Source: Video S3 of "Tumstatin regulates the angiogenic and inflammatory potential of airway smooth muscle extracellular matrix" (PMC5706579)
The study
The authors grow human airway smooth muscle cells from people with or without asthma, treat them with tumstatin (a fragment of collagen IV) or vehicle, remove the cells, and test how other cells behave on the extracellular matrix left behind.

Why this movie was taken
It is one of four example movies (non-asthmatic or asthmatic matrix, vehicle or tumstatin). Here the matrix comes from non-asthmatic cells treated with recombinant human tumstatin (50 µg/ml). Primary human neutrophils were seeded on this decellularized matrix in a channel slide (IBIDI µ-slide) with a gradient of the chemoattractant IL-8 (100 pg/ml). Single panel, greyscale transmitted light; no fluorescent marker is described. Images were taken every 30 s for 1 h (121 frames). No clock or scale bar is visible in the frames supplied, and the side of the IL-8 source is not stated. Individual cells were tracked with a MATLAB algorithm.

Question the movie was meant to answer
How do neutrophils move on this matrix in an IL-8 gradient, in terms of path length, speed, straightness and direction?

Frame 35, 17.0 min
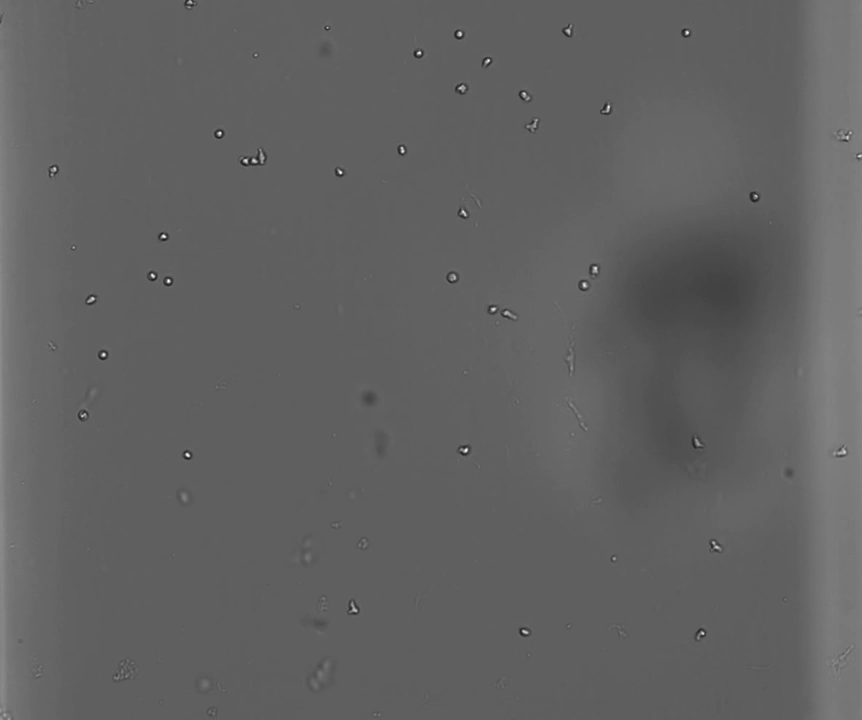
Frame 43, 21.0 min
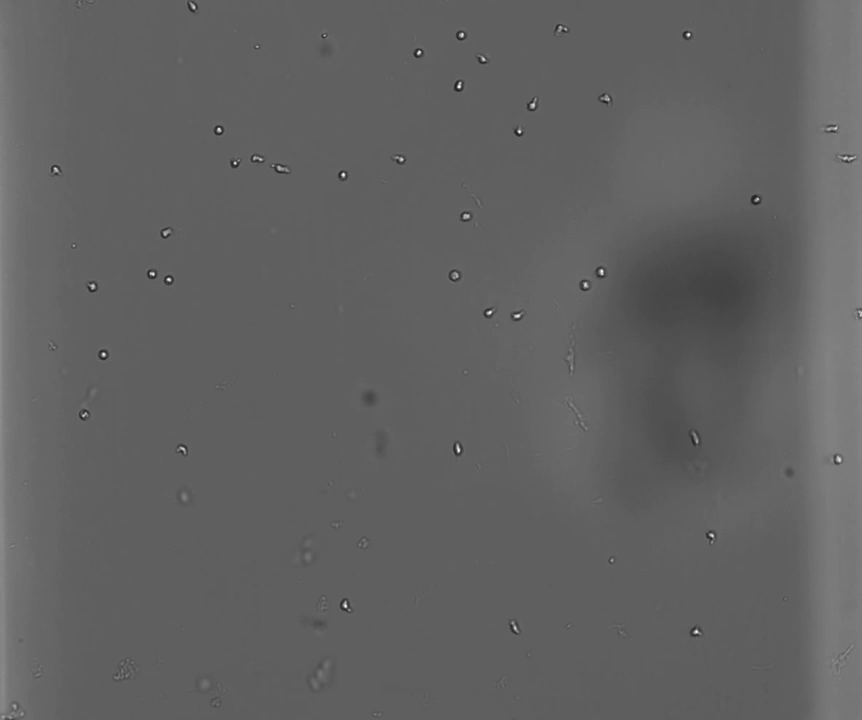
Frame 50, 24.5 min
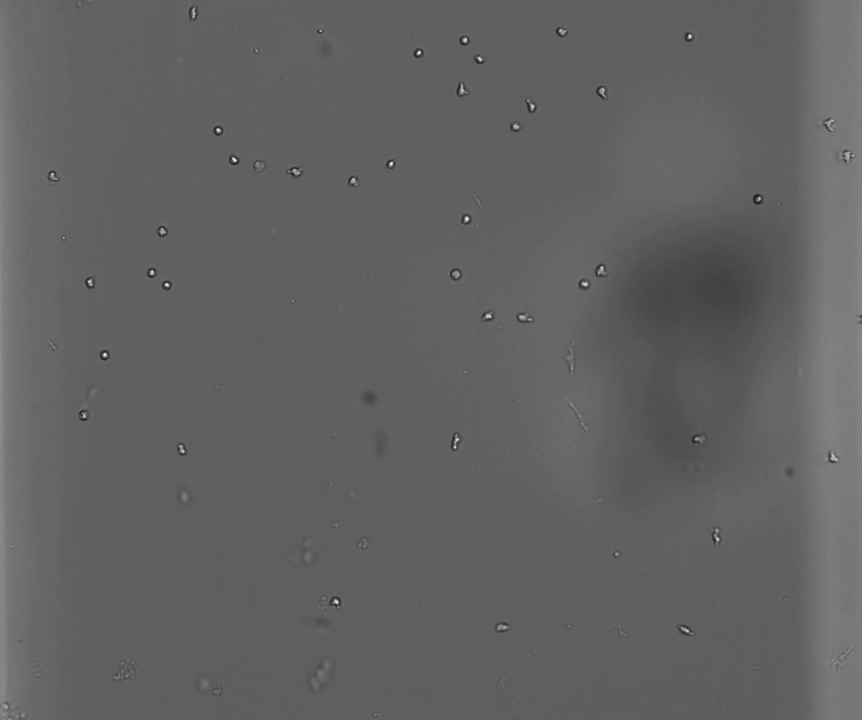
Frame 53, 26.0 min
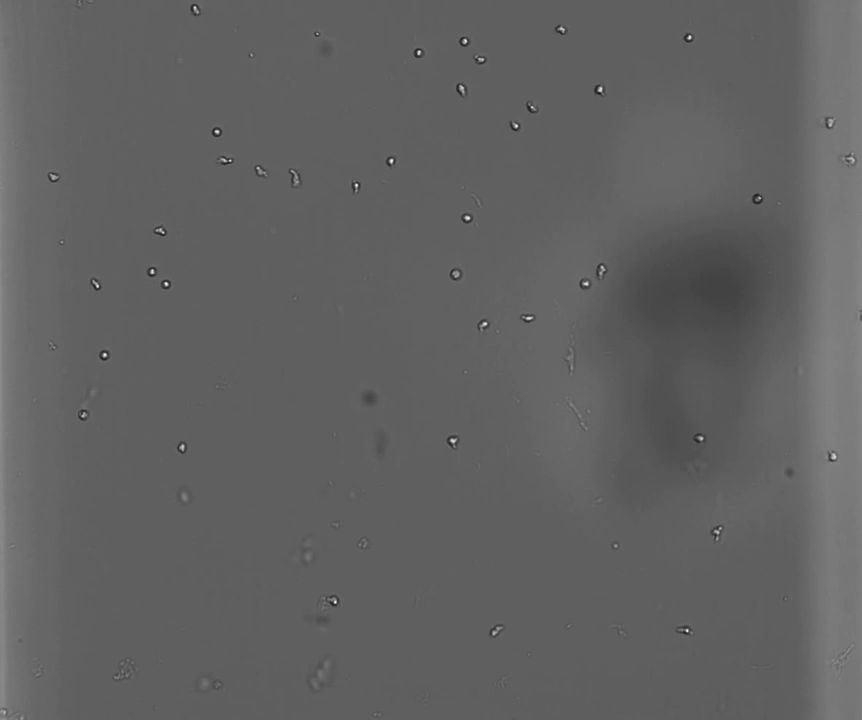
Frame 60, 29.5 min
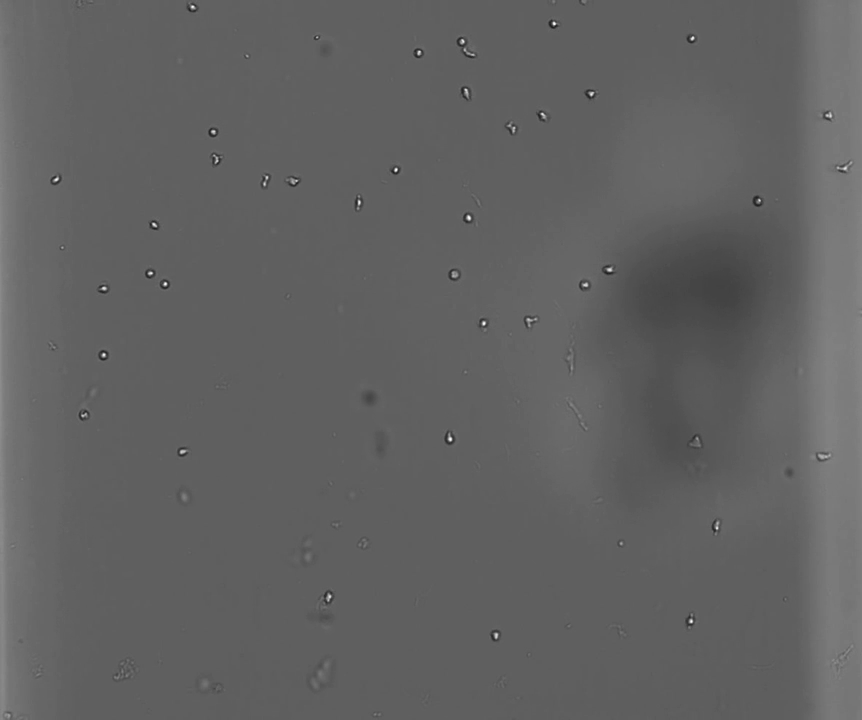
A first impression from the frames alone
A third neutrophil closes on an occupied round cell over about 43 minutes, almost without backtracking. Seen: by eye the gap shrinks from roughly seven cell diameters at 17 min to about two at 60 min. There are pauses (about 44.5-51 min) but almost no loss of ground, although the cell repeatedly forks, spreads, compacts and changes axis. This contrasts with the field-wide pattern of resets without net gain. It also moves away from the channel edge that most cells favour. Inference: a local cue from the occupied cell, such as leukotriene B4 or a matrix feature, could rectify random repolarisation into slow approach. One post-hoc case can also arise by chance.

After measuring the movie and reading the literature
Neutrophil's steady approach: real, but aim unproven
One neutrophil (1 of 52 nearby pairs) really does creep toward a parked neutrophil for 42 minutes with little backtracking, but neutrophils in this field show no general pull toward their neighbours, and randomly rotated tracks give an equally good approach in 0.5-30% of trials depending on how steadiness is scored.

Two tests went partly against a chance reading and come first. How rare the event is depends on scoring: when whole tracks are rotated at random, an equally good approach appears somewhere in the field in 0.5-30% of trials. And one other movie, S1, shows a weak step bias toward the nearest cell (p = 0.032, uncorrected for four movies). The decisive experiments, a BLT1 blocker or inert beads, cannot be run on these data.

The event is real, and there is one of it. From frame 35 to 119 one neutrophil closes on a round neutrophil from 81 to 23.5 px, about 6.5 to 1.9 cell diameters, losing at most 4 px. Drift is at most 2 px, and with the target frozen the cell still closes 63 px. It is 1 of 52 nearby pairs and the steadiest.

Is it aimed? A persistently crawling cell approaches whatever lies ahead. Shuffling this cell's own steps in time leaves the approach as steady in 22-49% of trials, and four other cells advance just as steadily toward empty points set along their own direction. So the steadiness mostly follows from net displacement. What remains unexplained is the aim, and for a single pair chosen afterwards that cannot be settled: counting only stationary targets, chance runs from 0.5 to 15%.

A general attraction would show in the population. In this movie 34 cells over 341 steps have no bias to the nearest cell (cosine -0.008, p = 0.64); a simulated pull of 20% of step length is always detected, 10% about half the time. Twenty motile cells do not close on 14 stationary ones beyond chance. S4 is also negative with good power; S2 has little power.

Details cut both ways. The cell heads 47 degrees off target for the first 14 minutes and ends as near the neighbour as the round cell. The neighbour also ends touching the round cell. The one visible line in the matrix does not align its steps. It moves away from IL-8, as do four of the eleven other cells displaced over 40 px.

The paper pools track statistics, and neither its neutrophil text nor Figures 1 and S2 examine pairs. Rounded pioneer neutrophils that draw others are described at zebrafish wounds, and chance encounters mimicking chemotaxis have a published test.

Inference: chance about 78%, a cue from this cell about 12%, a matrix cue about 8%.

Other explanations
Local attractant (e.g. LTB4) from this round cell or the pair around it: about 12%. For: low chance values under some scorings; neighbour 34 also ends touching the round cell; weak positive step bias in S1. Against: no field-wide bias in this movie; 47 degrees off target in the first 14 min. A cue from one cell only cannot be excluded with n = 1. Decisive tests (BLT1 antagonist, leukotriene-synthesis inhibitor, beads) cannot be run on these data.

Matrix feature: about 8%. For the one visible faint line (coordinates read by eye) the cell came within 12 px in frames 84-93 but its steps were no more aligned with it (|cos| 0.68, n = 13) than elsewhere (0.69). Invisible matrix cues are untested.

IL-8 chemotaxis: under 1%; the source is left and the cell moves right.

Drift, target motion or track swap: rejected (drift <=2 px, frozen target 63 px closing, largest focal step 7.2 px).

Neighbour 34 as the target: less steady over the window, efficiency 0.77, loss 9.9 px.

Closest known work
Nearest in behaviour: PMC8298094 (passages read), zebrafish: a rounded, non-motile, non-apoptotic pioneer neutrophil becomes the focal point for others. Same geometry; there it is a wound with many cells and a true swarm, here one approach to one cell in vitro.

Nearest in argument: PMC8298713 (passages read): seeing a cell meet a target does not show chemotaxis, because blind migration does it too; gives a step-wise test. Its abstract and passages read concern NK and tumour cells.

PMC7372224 (passages read): contact with necrotic tissue drives calcium alarm and LTB4 swarming in zebrafish. PMC7804120 (passages read): neutrophil-like HL-60 cells swarm to zymosan clusters, delayed by BLT1/2 antagonists. PMC11705959, PMC8152805 and PMC7184738: search results only.

Left as new: only the suggestion that one isolated round neutrophil attracts one other on airway matrix, which is not established.

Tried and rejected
My first draft gave chance as 17-30%; that used a looser bar (efficiency >=0.9). With the observed values and four smoothings the range is 0.5-30%, so the claim is narrowed. Turn-shuffled random walk: dropped as a null, it fails for other displaced cells too. Counting steady approaches as a test for attraction: insensitive (in S1 a simulated 40% pull gives 0.125 events, against 0.11 for none). S1 30-60 px bin, cosine 0.142 (p = 0.017, one of 12 bins), and S1 pooled 0.081 (p = 0.032, one of four movies): positive, neither survives correction. Mean pair closing exceeds the null in S1, S2 and S4; shared leftward drift of cells could produce this (inference, untested). Whole-field registration was unstable in two other movies, and the other movies were not drift-corrected.

